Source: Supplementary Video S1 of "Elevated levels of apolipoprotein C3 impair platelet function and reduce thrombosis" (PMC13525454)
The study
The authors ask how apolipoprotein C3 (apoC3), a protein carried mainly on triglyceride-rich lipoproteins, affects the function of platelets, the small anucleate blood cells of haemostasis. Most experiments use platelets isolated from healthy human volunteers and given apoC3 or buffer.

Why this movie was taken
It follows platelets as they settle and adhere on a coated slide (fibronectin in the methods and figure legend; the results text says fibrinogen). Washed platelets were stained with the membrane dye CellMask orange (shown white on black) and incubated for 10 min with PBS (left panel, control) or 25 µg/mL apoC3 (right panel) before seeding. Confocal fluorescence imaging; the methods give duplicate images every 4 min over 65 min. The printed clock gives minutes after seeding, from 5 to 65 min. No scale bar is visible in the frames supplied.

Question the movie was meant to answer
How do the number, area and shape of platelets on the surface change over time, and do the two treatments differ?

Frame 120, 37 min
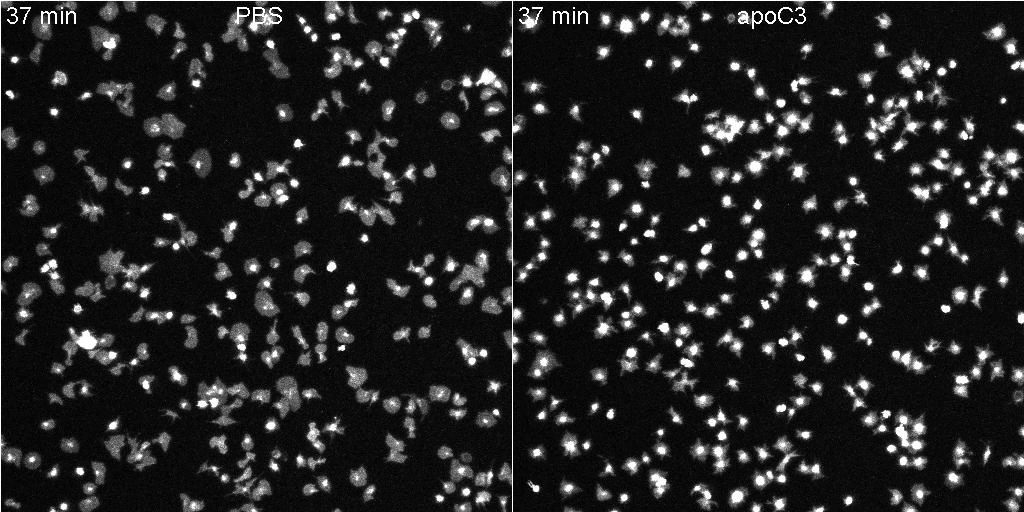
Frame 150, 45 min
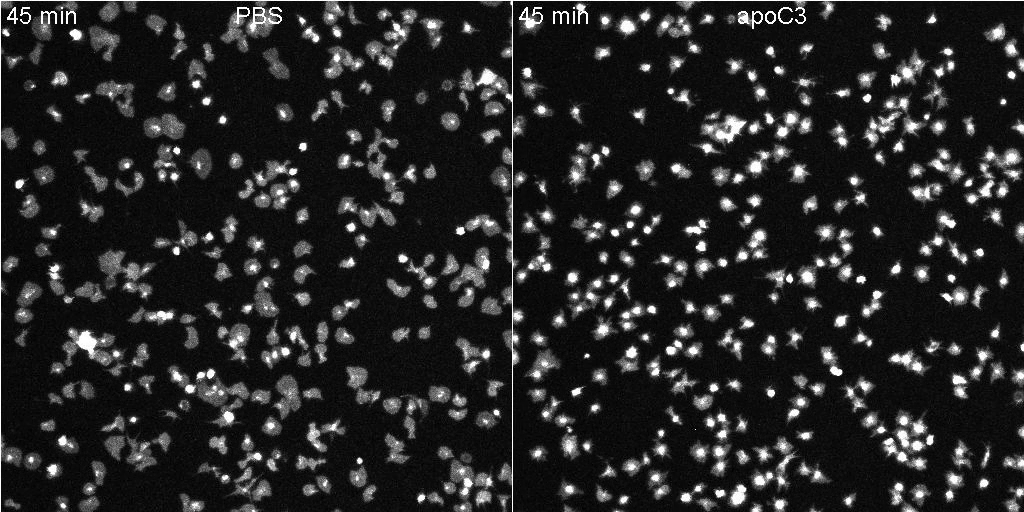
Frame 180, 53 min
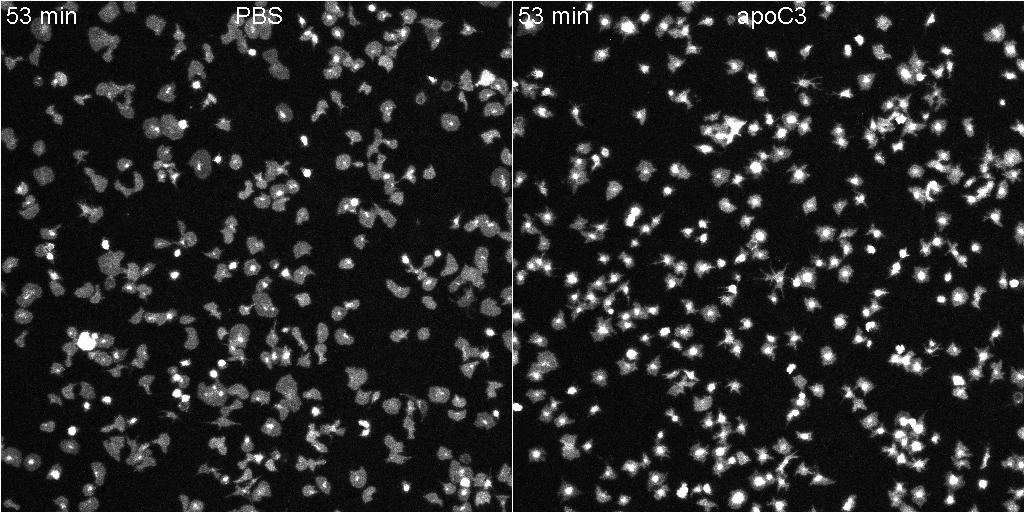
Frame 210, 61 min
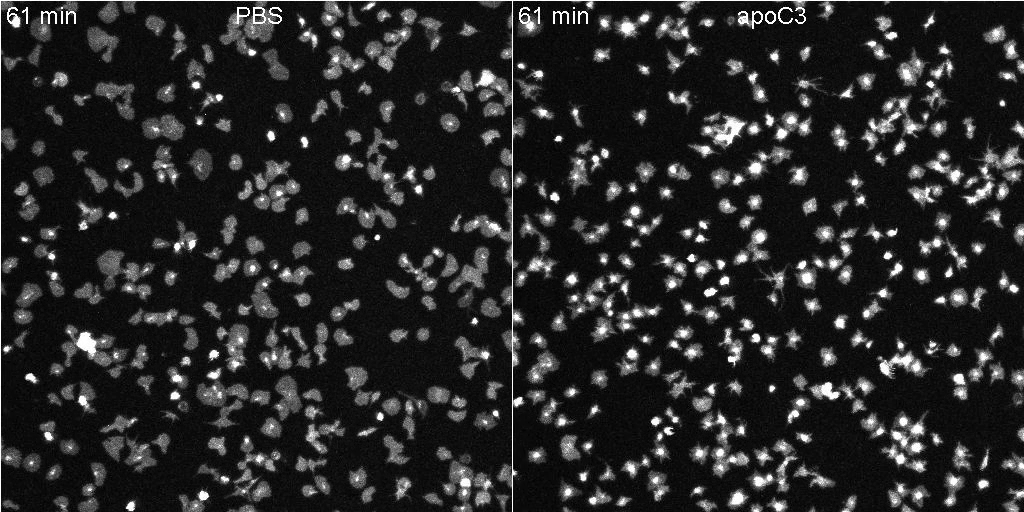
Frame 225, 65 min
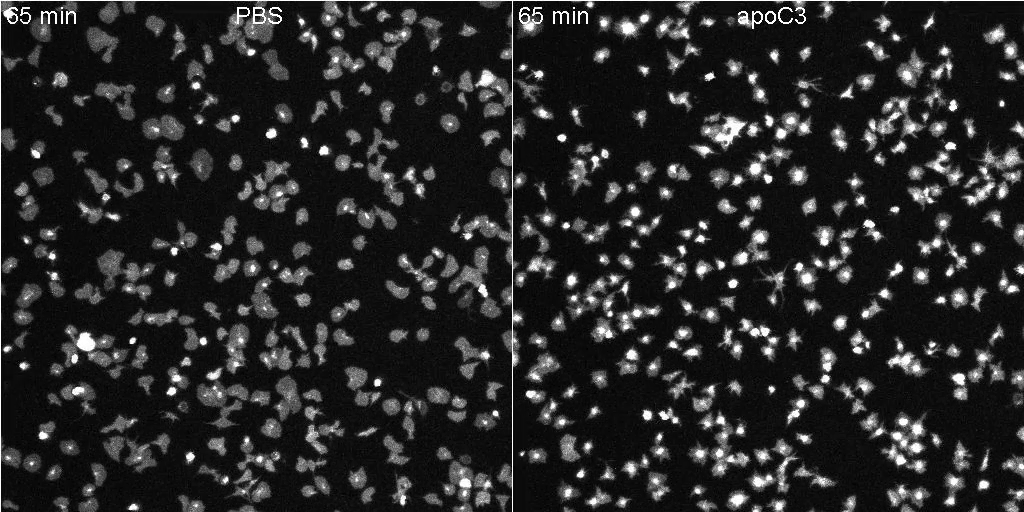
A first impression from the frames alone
A long-anchored star switches late to long, fine, persistent filopodia. The platelet stays a short-armed star until about 37-41 min, then extends long arms mainly to one side by 45-49 and in several directions by 53, while its centre dims and no web fills in. An equally early star beside it keeps a bright body to the end, so the shared surface and medium do not dictate this fate. Filopodia normally come first in spreading, so a late burst in an old cell is unusual and implies membrane can leave the centre without making a sheet. The arms could also be retraction fibres, but the cell body does not pull back from a previously larger outline.

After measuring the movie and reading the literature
One platelet grows long thin arms late
In one apoC3-treated sample, 2 of 134 platelets that had been attached for at least half an hour pushed out several long thin arms instead of spreading into a disc; 0 of 118 in the control did, a difference too small to credit to apoC3.

Platelets usually put out short filopodia first and then fill the gaps with a sheet. The observation is of an apoC3-treated platelet that seems to wait, then send out long fine arms.

That event is real. The movie has 16 separate images, four minutes apart. The cell landed by 9 min and stayed a bright, short-armed star to 37 min. Arms began at 41 min and pointed several ways by 53. Places that hold arms at 65 min were dark through 37 min, and the body did not move once drift was removed. Other dim cell regions kept their brightness, so the rising background did not uncover old arms. Retraction fibres are unlikely, though a sheet lost within four minutes cannot be excluded.

It is also rare. Of cells attached by 13 min and still there at 65, 2 of 134 in the apoC3 field grew long arms in several directions at or after 41 min; one of those two is crowded and judged by eye. In the control, 0 of 118 did, although one grew a single long arm from about 33 min. These counts do not separate the treatments. The similar cell near the top landed only by 29 min with an arm already out, so it is no late switch. The other movie shows blood vessels and cannot test this.

Several of the first reader's supports fail. The neighbour landed earlier than the star and its centre is saturated. A small web does form at 41-45 min and then thins, so part of the arms may be ribs of a failed sheet. The dimming centre is not special: 13% of attached apoC3 cells and 31% of control cells dim as much. It shows flattening, not that membrane moved into the arms.

What causes the arms, and whether they contain actin, is untested: only membrane was stained, in one field per treatment. The paper already reports that apoC3 platelets stay star-shaped and form filopodia but not lamellipodia, citing this video. I could not view its Figure 7. Persistent filopodia in some platelets and filopodia without full sheets in Cyfip1-null platelets are also published. What is left is timing: long arms starting more than half an hour after attachment, clear in one cell and probable in a second. Imaging actin every few seconds from 35 min, in many paired fields, would decide whether this matters.

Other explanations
1. Partial lamella that collapsed between ribs: about 15%, possibly together with the main explanation. For: ring signal peaks at 45 min and a wedge thins afterwards. Against: outer arms reach past the wedge.
2. Retraction fibres from a larger outline: about 7%. Against: dark arm positions before 41 min and a still body. A sheet formed and lost within 4 min cannot be excluded.
3. Tethers pulled by settling platelets or flow: about 6%. For: a bright platelet touches the star's right side at 45 min. Against: arms start on the left and go several ways.
4. Display scaling or focus: about 2%. Background rises 5 to 16, but dim cell regions stay flat and neighbours sharp.
5. Microtubule-filled processes or a dying cell: untested, no label.

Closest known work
Nearest: PMC13525454 (source, opened, passages read). Same: star shape, filopodia without lamellipodia. Left as new: only the timing in single cells.
PMC4776100 (opened): live single platelets have short-lived or numerous persistent filopodia; lamellipodia can form between filopodia and retract. Differs: filopodia number rises quickly at the start; no late burst after about 30 min in the passages read.
PMC10886774 (opened): Cyfip1-null mouse platelets have filopodia without full lamellipodia; no late switch in the passages read.
PMC7281675 (opened): some platelets on fibrinogen remain in the filopodia state at 1 h; no delayed burst in the passages read.
PMC12468529 (opened): apoC3 acts on platelets through GPIIb/IIIa; spreading is discussed, not imaged, in the passages read.

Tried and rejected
Connected-object reach failed where neighbours merged with the star, and the row labelled 'top' measured the wrong cell. Sector profiles are contaminated by neighbours on the right and below. The thin-process counter finds the star's arms from 45 min and none at 29-41 (positive control), so it misses the shorter arms seen by eye at 41; it also marks rings and cell corners. Its persistent version also attaches the star's lower arm to the small cell beneath it, so cells were classified by eye on the montages, unblinded. A check was empty. Earlier wording that gave three stars against none is withdrawn, as one of the three landed late.

